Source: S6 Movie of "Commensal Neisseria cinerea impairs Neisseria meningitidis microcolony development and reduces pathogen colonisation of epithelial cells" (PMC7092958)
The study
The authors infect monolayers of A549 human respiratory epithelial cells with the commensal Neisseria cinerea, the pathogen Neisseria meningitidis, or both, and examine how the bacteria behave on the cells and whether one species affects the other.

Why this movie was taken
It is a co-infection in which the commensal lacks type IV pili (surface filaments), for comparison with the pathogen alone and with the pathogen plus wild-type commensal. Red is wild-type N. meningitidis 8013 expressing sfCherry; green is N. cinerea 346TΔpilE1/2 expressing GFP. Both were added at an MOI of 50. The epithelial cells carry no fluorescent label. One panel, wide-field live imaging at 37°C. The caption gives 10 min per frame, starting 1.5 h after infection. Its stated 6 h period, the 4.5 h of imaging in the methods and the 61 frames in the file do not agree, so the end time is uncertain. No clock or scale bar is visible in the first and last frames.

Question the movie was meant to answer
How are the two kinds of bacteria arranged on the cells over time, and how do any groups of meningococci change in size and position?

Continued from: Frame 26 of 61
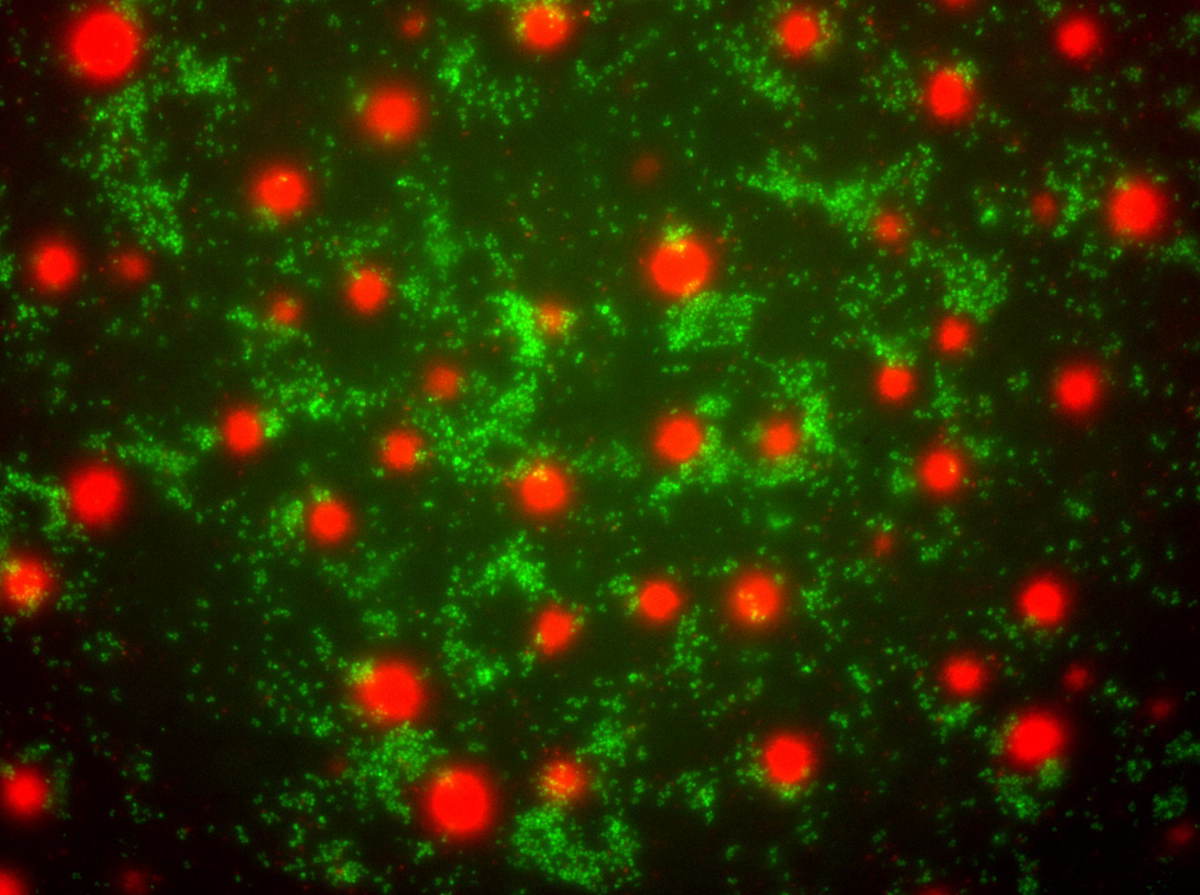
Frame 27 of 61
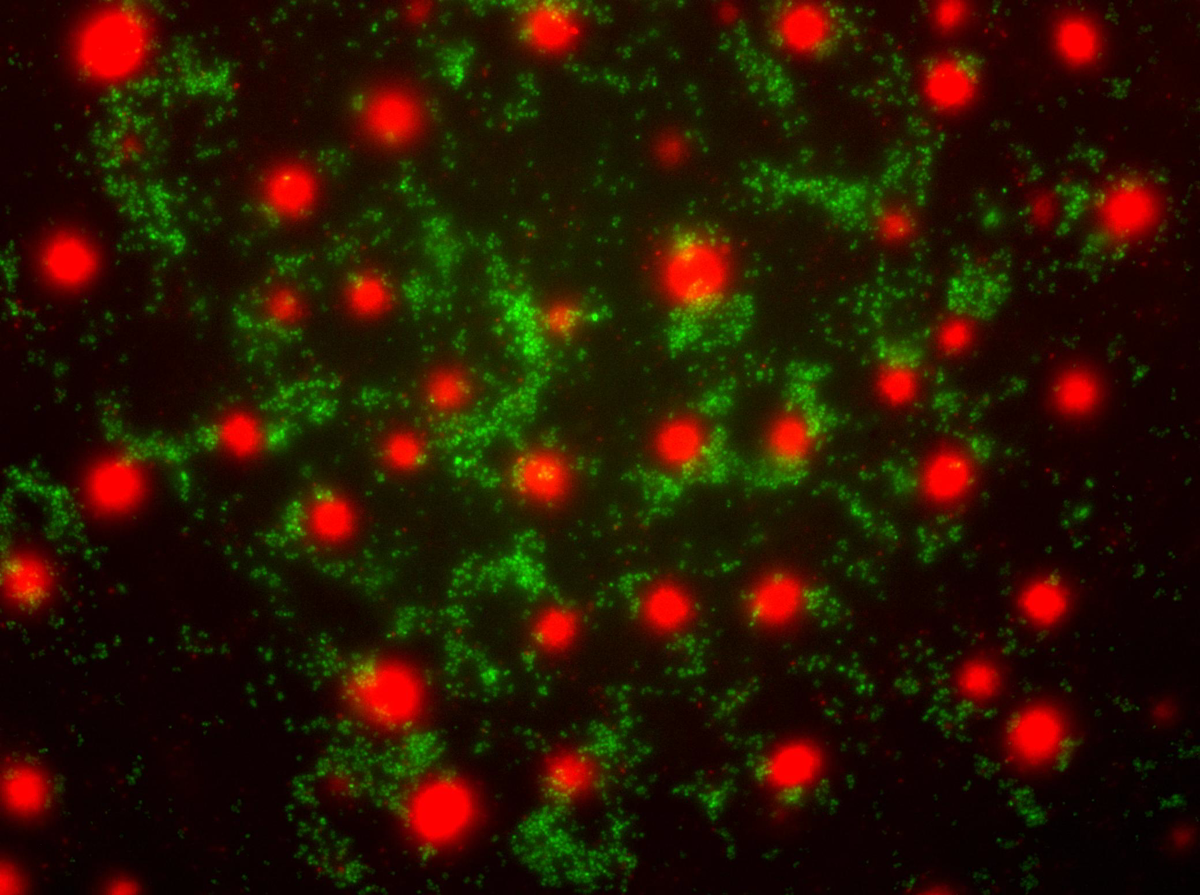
Meningococcal microcolonies are absorbing small neighbours, and the larger colony can move to meet the smaller one. Near the left margin, a large colony and the faint cluster beside it become one bigger, round colony, shifted toward where the cluster lay. At lower right, another small cluster vanishes as its neighbour moves toward its position. Reciprocal pulling by pili would explain both, though detachment of the small clusters remains possible, especially at lower right, where growth is less obvious.

Several colonies that did not visibly fuse also shift, including the large fused one above the centre, by about a fifth of its diameter, whereas the central colony hardly moves. Many shifts point the same way. The N. cinerea patches follow that direction too, but by much less, so a slight displacement of the whole field explains only part of it; gentle flow may add to pilus-driven movement. One colony below the centre slides partly off GFP cocci that had overlapped it, leaving them at its edge, again suggesting loose stacking. N. cinerea patches otherwise change little; their dimming again follows the falling GFP background.

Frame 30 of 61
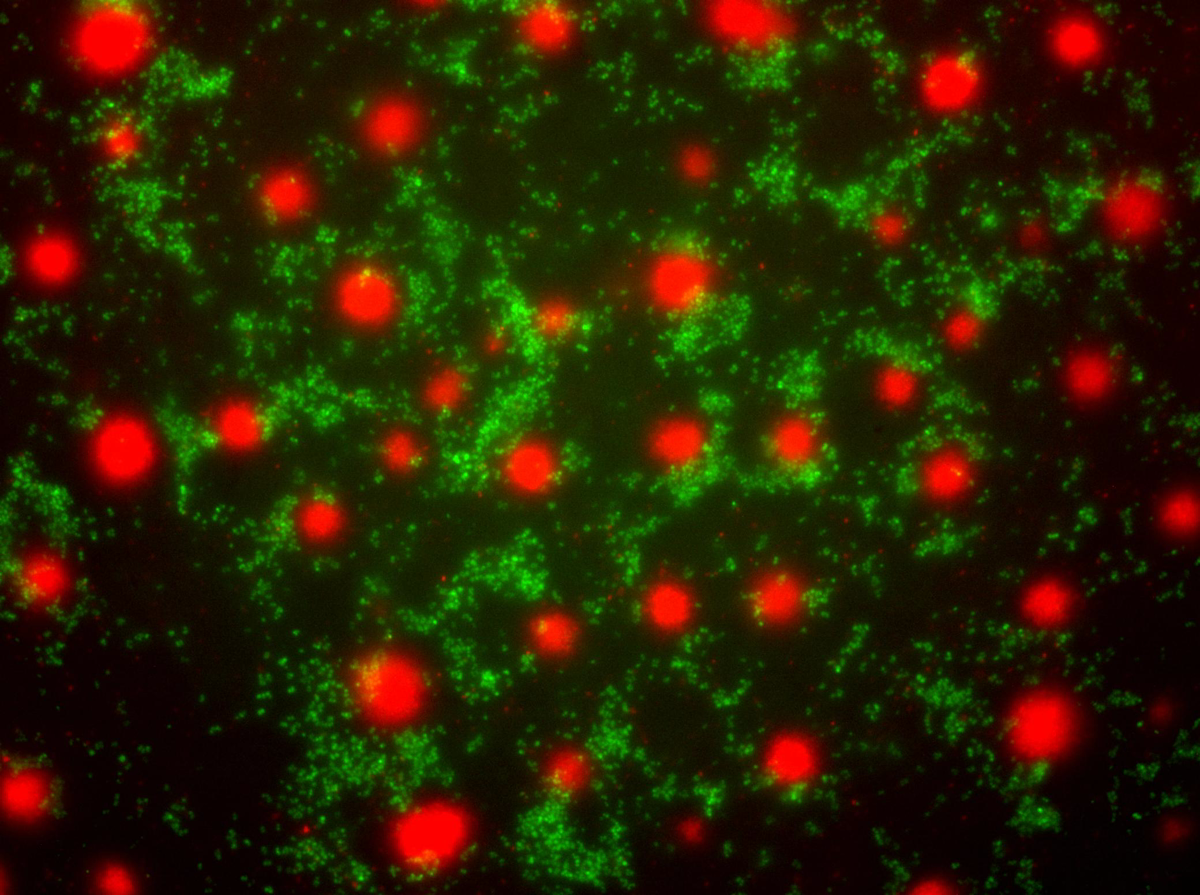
Meningococcal microcolonies are now fusing in several places at once, so their number falls as the survivors enlarge. At lower right, two neighbours become one larger, round colony within 10 min, and at upper right a colony at the top margin vanishes just as the one below it grows. Left of centre, a small colony disappears in the last 10 min while its neighbour becomes much larger. Near the top margin, a newcomer and a resident are replaced by an elongated colony lying between them, probably a fusion caught before it rounds up. Pilus retraction probably drives these mergers, since division could not enlarge colonies so quickly.

N. cinerea again fails to travel with the meningococci: GFP cocci remain where the small colony left of centre had been. The large colony near the left margin enlarges abruptly and moves over part of a commensal trail, whose remaining cocci crowd its far side. They may have been pushed aside or partly hidden. The branching patch separates into clumps, perhaps through host-cell movement.

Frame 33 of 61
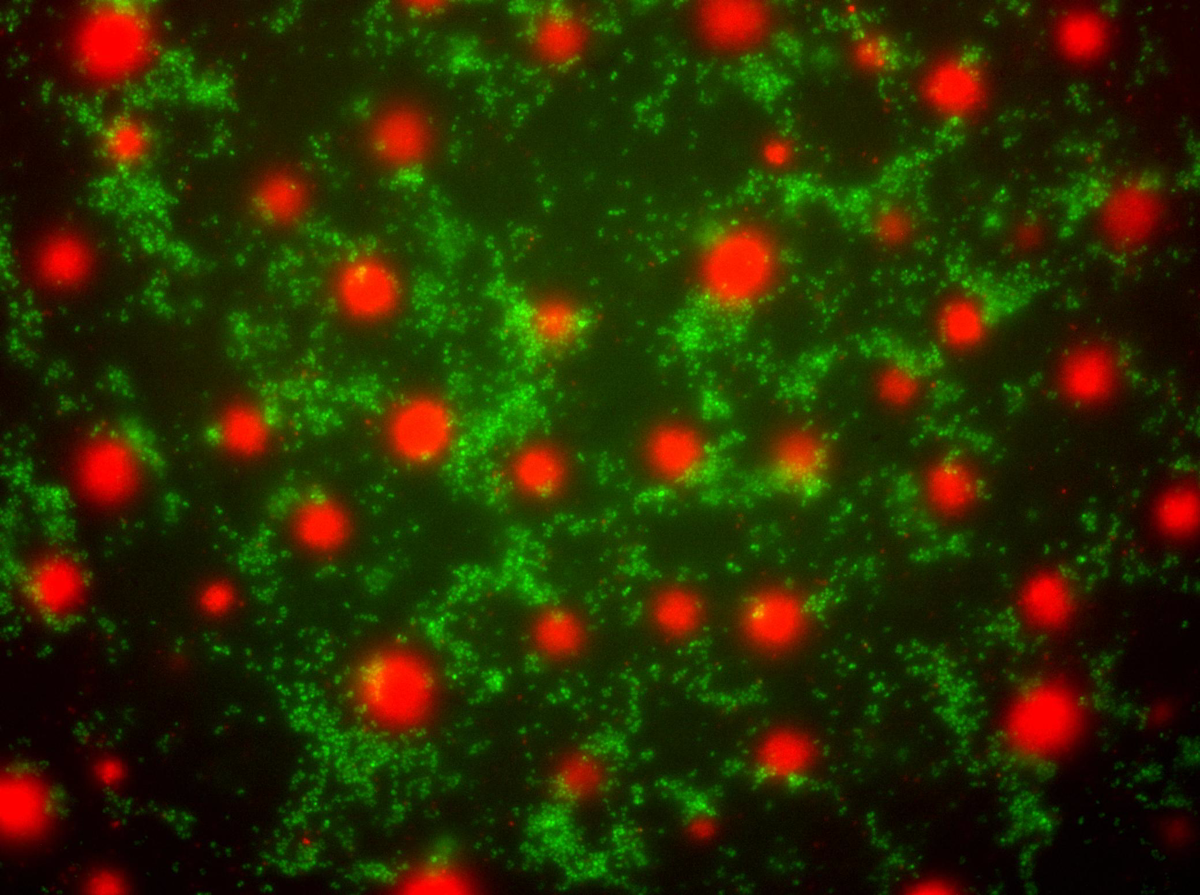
Meningococci are still enlarging their microcolonies by coalescence. Left of centre, two small neighbours hold their places for 10 min, then become one elongated body along the line that joined them; 10 min later this is a single round colony. Such rounding suggests the cocci can rearrange inside the aggregate while pili probably keep it cohesive. The elongated colony at the top margin has also become rounder, supporting my reading of a fusion caught midway. At lower left, another colony elongates and then rounds, probably after absorbing one at the field's edge.

Small compact colonies keep appearing within 10 min, so arrival or settling still replenishes the population. The large colony above the centre moves about two-thirds of its diameter in the last 10 min. A small neighbour leaves its place then too, but whether it moved or fused is unclear.

N. cinerea largely stays put, including the patch beneath that moving colony. Its patches look brighter mainly because the GFP background rose, so this is not evidence of growth.

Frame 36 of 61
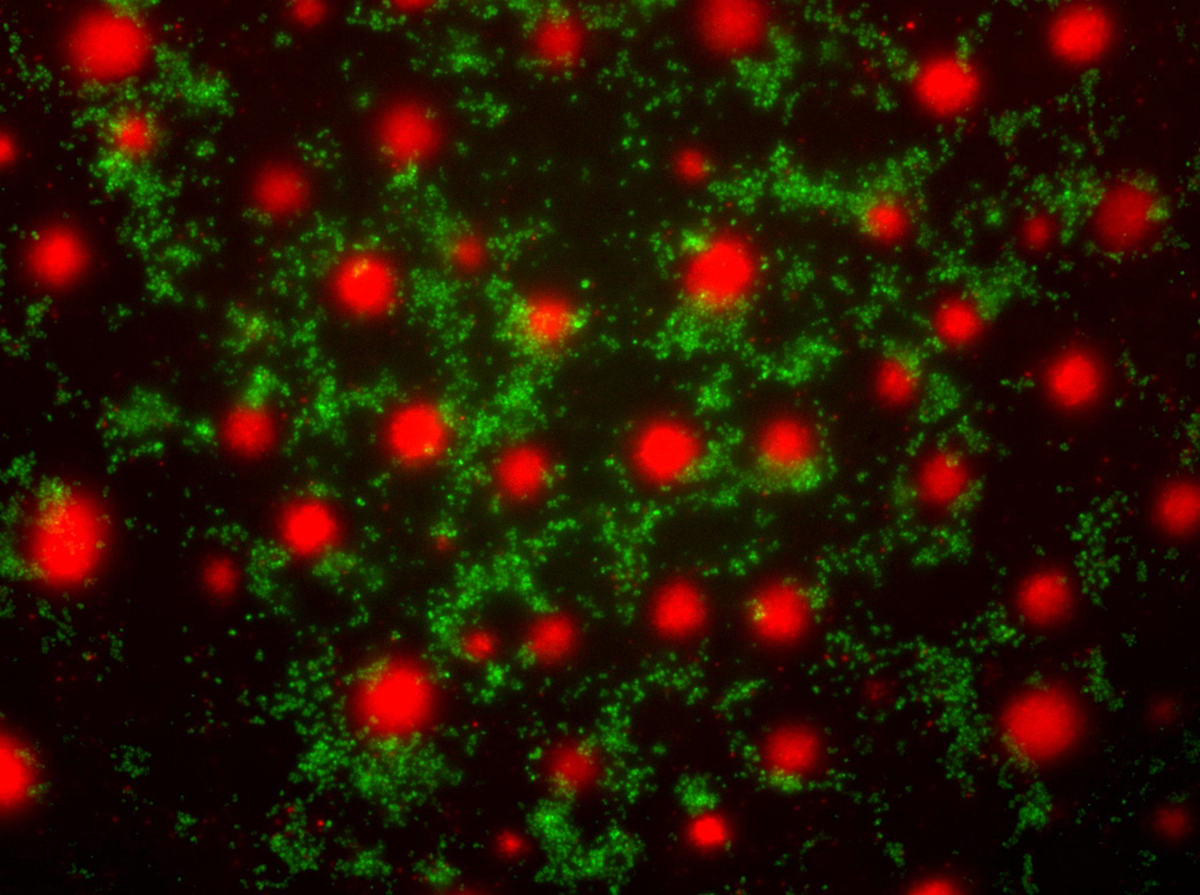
Meningococci are still consolidating by fusion, and the large colony at the left margin takes part in two mergers within 30 min. A compact newcomer appears beside it, then disappears as the colony shifts that way and enlarges; in the last 10 min this colony and the one below are replaced by a single elongated body lying between them, not yet rounded. Beside the upper N. cinerea band, a small colony travels toward a dim resident, then vanishes as the resident brightens and compacts. Farther toward the upper right, another cluster disappears as its neighbour grows. Pilus retraction probably draws them together over the last stretch, though flow may aid the approach. New small clusters near the centre and lower edge keep replenishing the population.

N. cinerea stays in place as the left-margin colony moves away, leaving a commensal patch behind. GFP cocci over the fused body could be carried along or merely overlapped. Dimming between patches follows the falling GFP background, so it does not show loss.

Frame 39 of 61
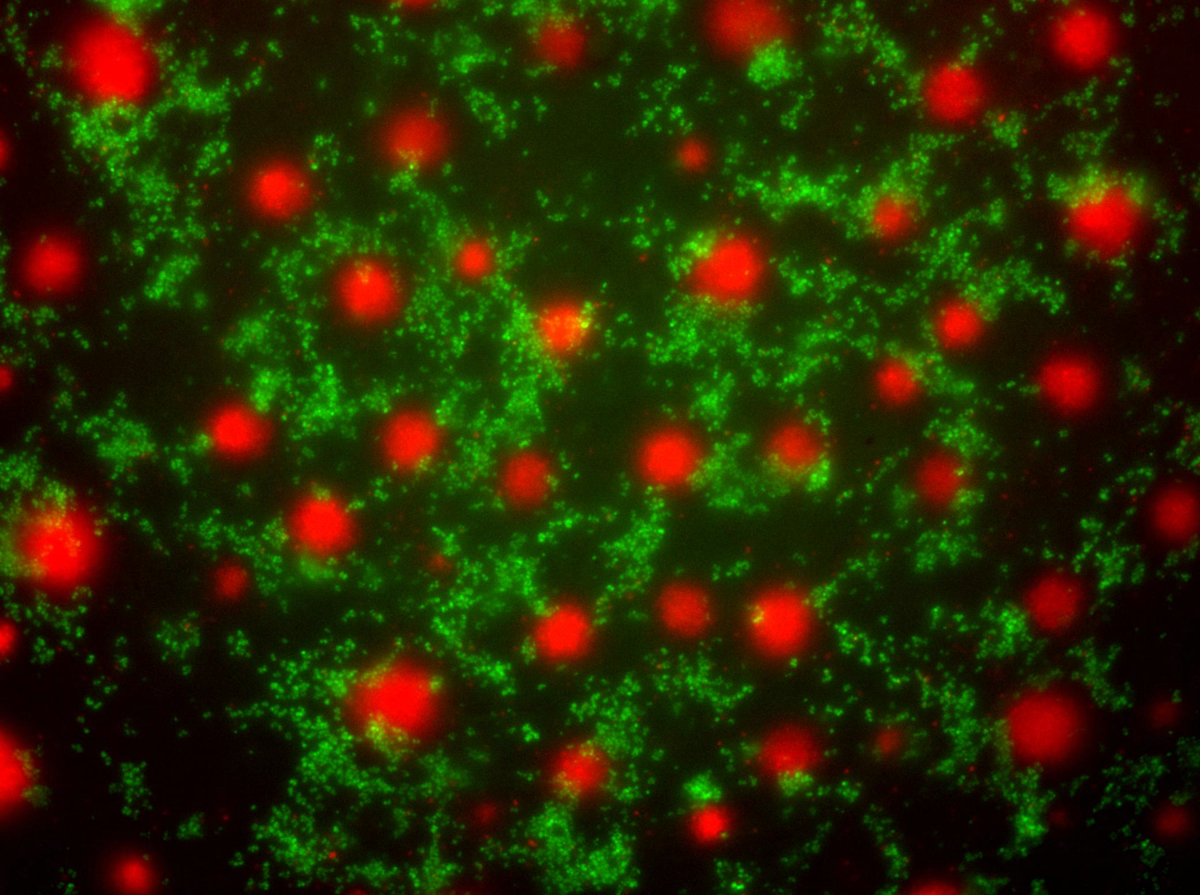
Meningococcal microcolonies are still consolidating, and here a newcomer can be followed from arrival to apparent capture. A compact colony appears within 10 min beside an N. cinerea patch at left, moves toward a resident colony over the next 10 min, then vanishes as the resident brightens, enlarges and shifts toward it. Attractive pulling by pili would explain the final step; flow or host-cell movement may have brought it close. At upper left, a large colony moves over toward a small one that disappears, and at upper right a colony shifts toward its vanished neighbour while becoming brighter. The elongated body at the left margin has rounded up, supporting my reading of it as a recent fusion.

N. cinerea stays behind in both left-hand mergers: its patch beside the newcomer's path holds its place, and a commensal network remains where the small upper-left colony had been. It still forms no round aggregates. Its patches look fuller, but the GFP background rose too, so growth is uncertain.

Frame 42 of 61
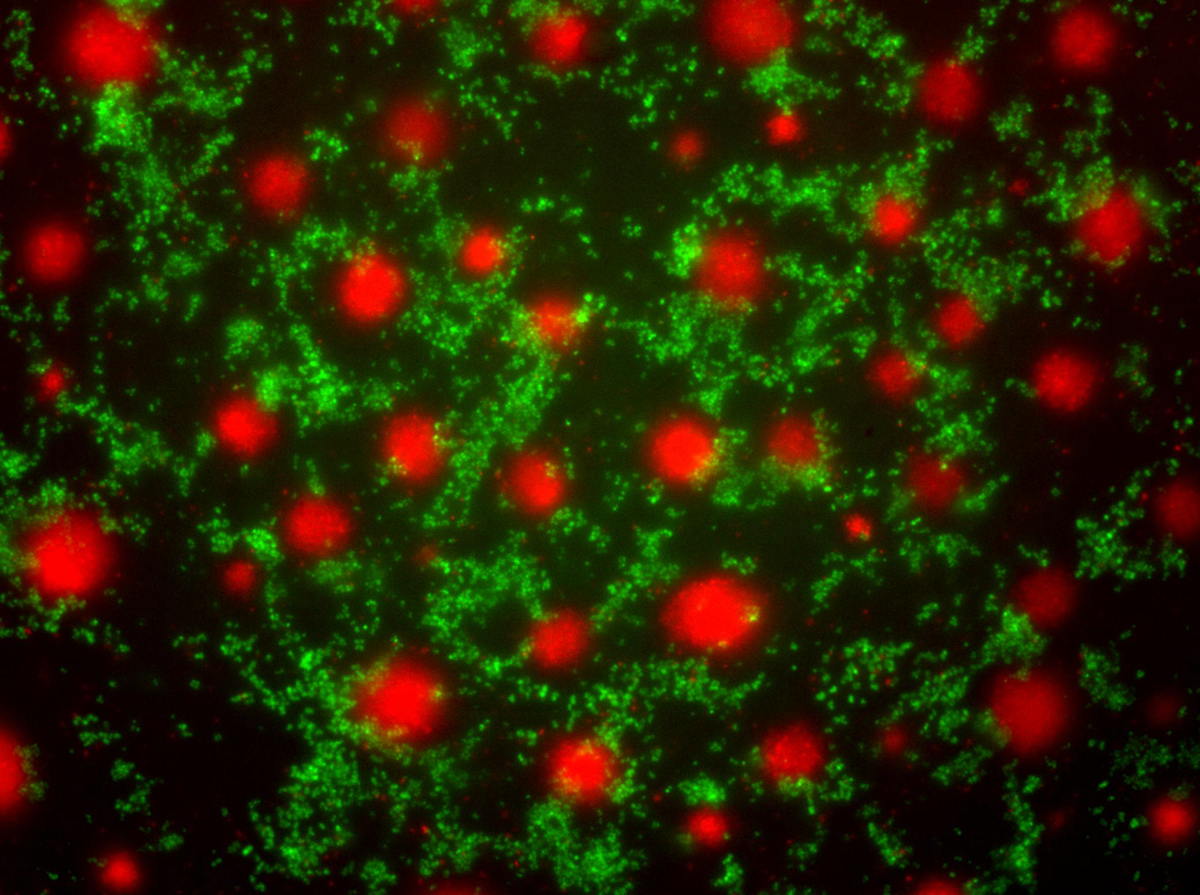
Meningococcal microcolonies are still consolidating, and the clearest merger shows how differently the commensal behaves. Below the centre, two colonies stay separate for 20 min, then within 10 min become one large oval body, a fusion not yet rounded. The right-hand partner probably swept left under pilus retraction: GFP cocci once on its inner edge now lie at the right edge of the fused body while hardly changing position. They were therefore more likely held on the host surface than carried within the colony.

Other colonies, including one near the lower edge and one at upper left, enlarge and elongate within 10 min, then round up, with no prominent neighbour lost. They may be capturing faint or suspended aggregates, so fusion need not always consume visible surface colonies. Small compact newcomers appear below the top margin and right of centre, and another moves in from the left margin, so replenishment continues.

N. cinerea keeps its open network; GFP brightness again follows the background, leaving growth unresolved.

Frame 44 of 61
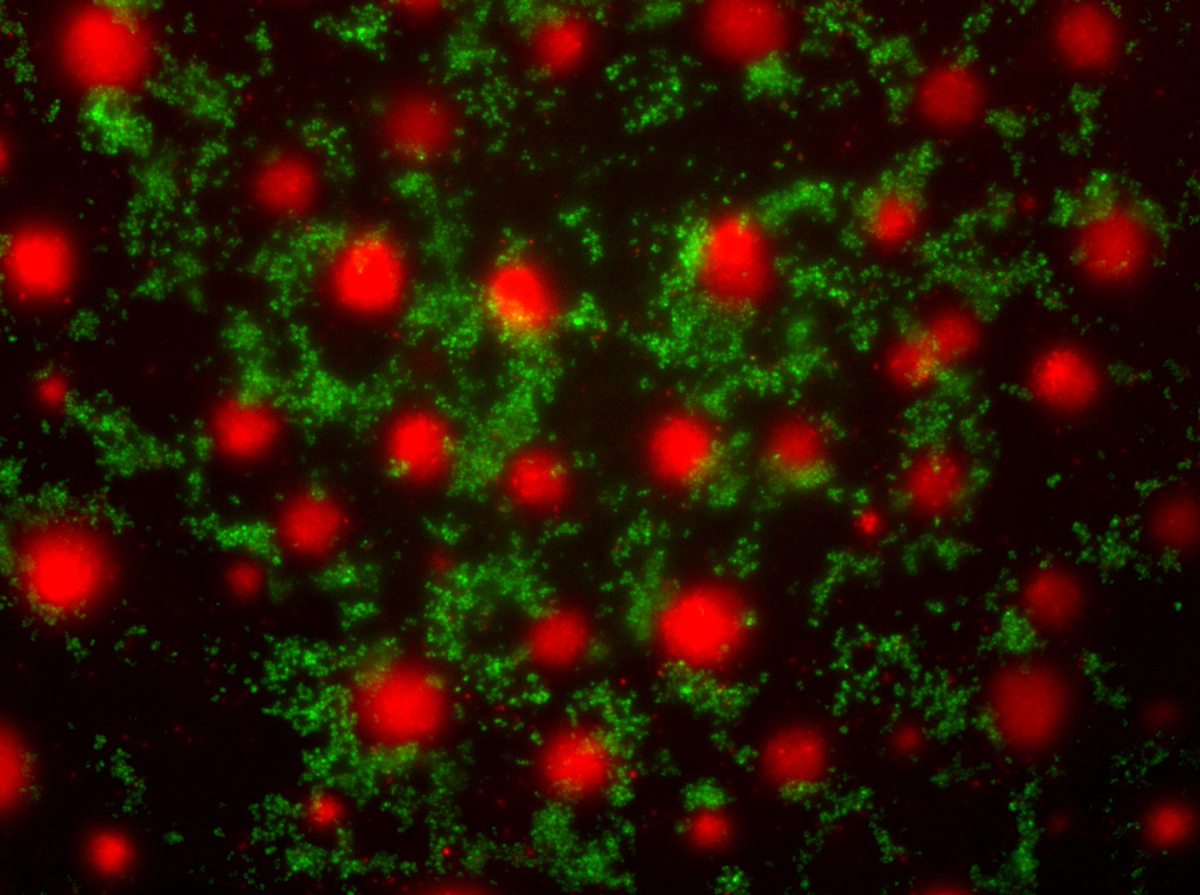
Meningococci are coalescing in several places at once, and one large colony appears to capture two small ones together. Right of centre near the top, two compact colonies first move toward a larger neighbour, then both vanish in the last 10 min as it brightens and stretches toward them. This fits a three-way fusion pulled together by pili, though detachment of either small colony remains possible. Above the centre, two colonies hold their places for 10 min, then become one body elongated along the line between them. Farther right, two more now touch as a two-lobed pair, a fusion probably just starting. The oval body below the centre has become rounder, supporting droplet-like relaxation. A small compact newcomer near the lower left shows that replenishment continues.

N. cinerea did not follow the fusion above the centre: a GFP clump that bordered one partner keeps its place, leaving a gap as the meningococci pull away. Scattered commensal cocci look sparser, but the GFP background fell too, so loss is uncertain.

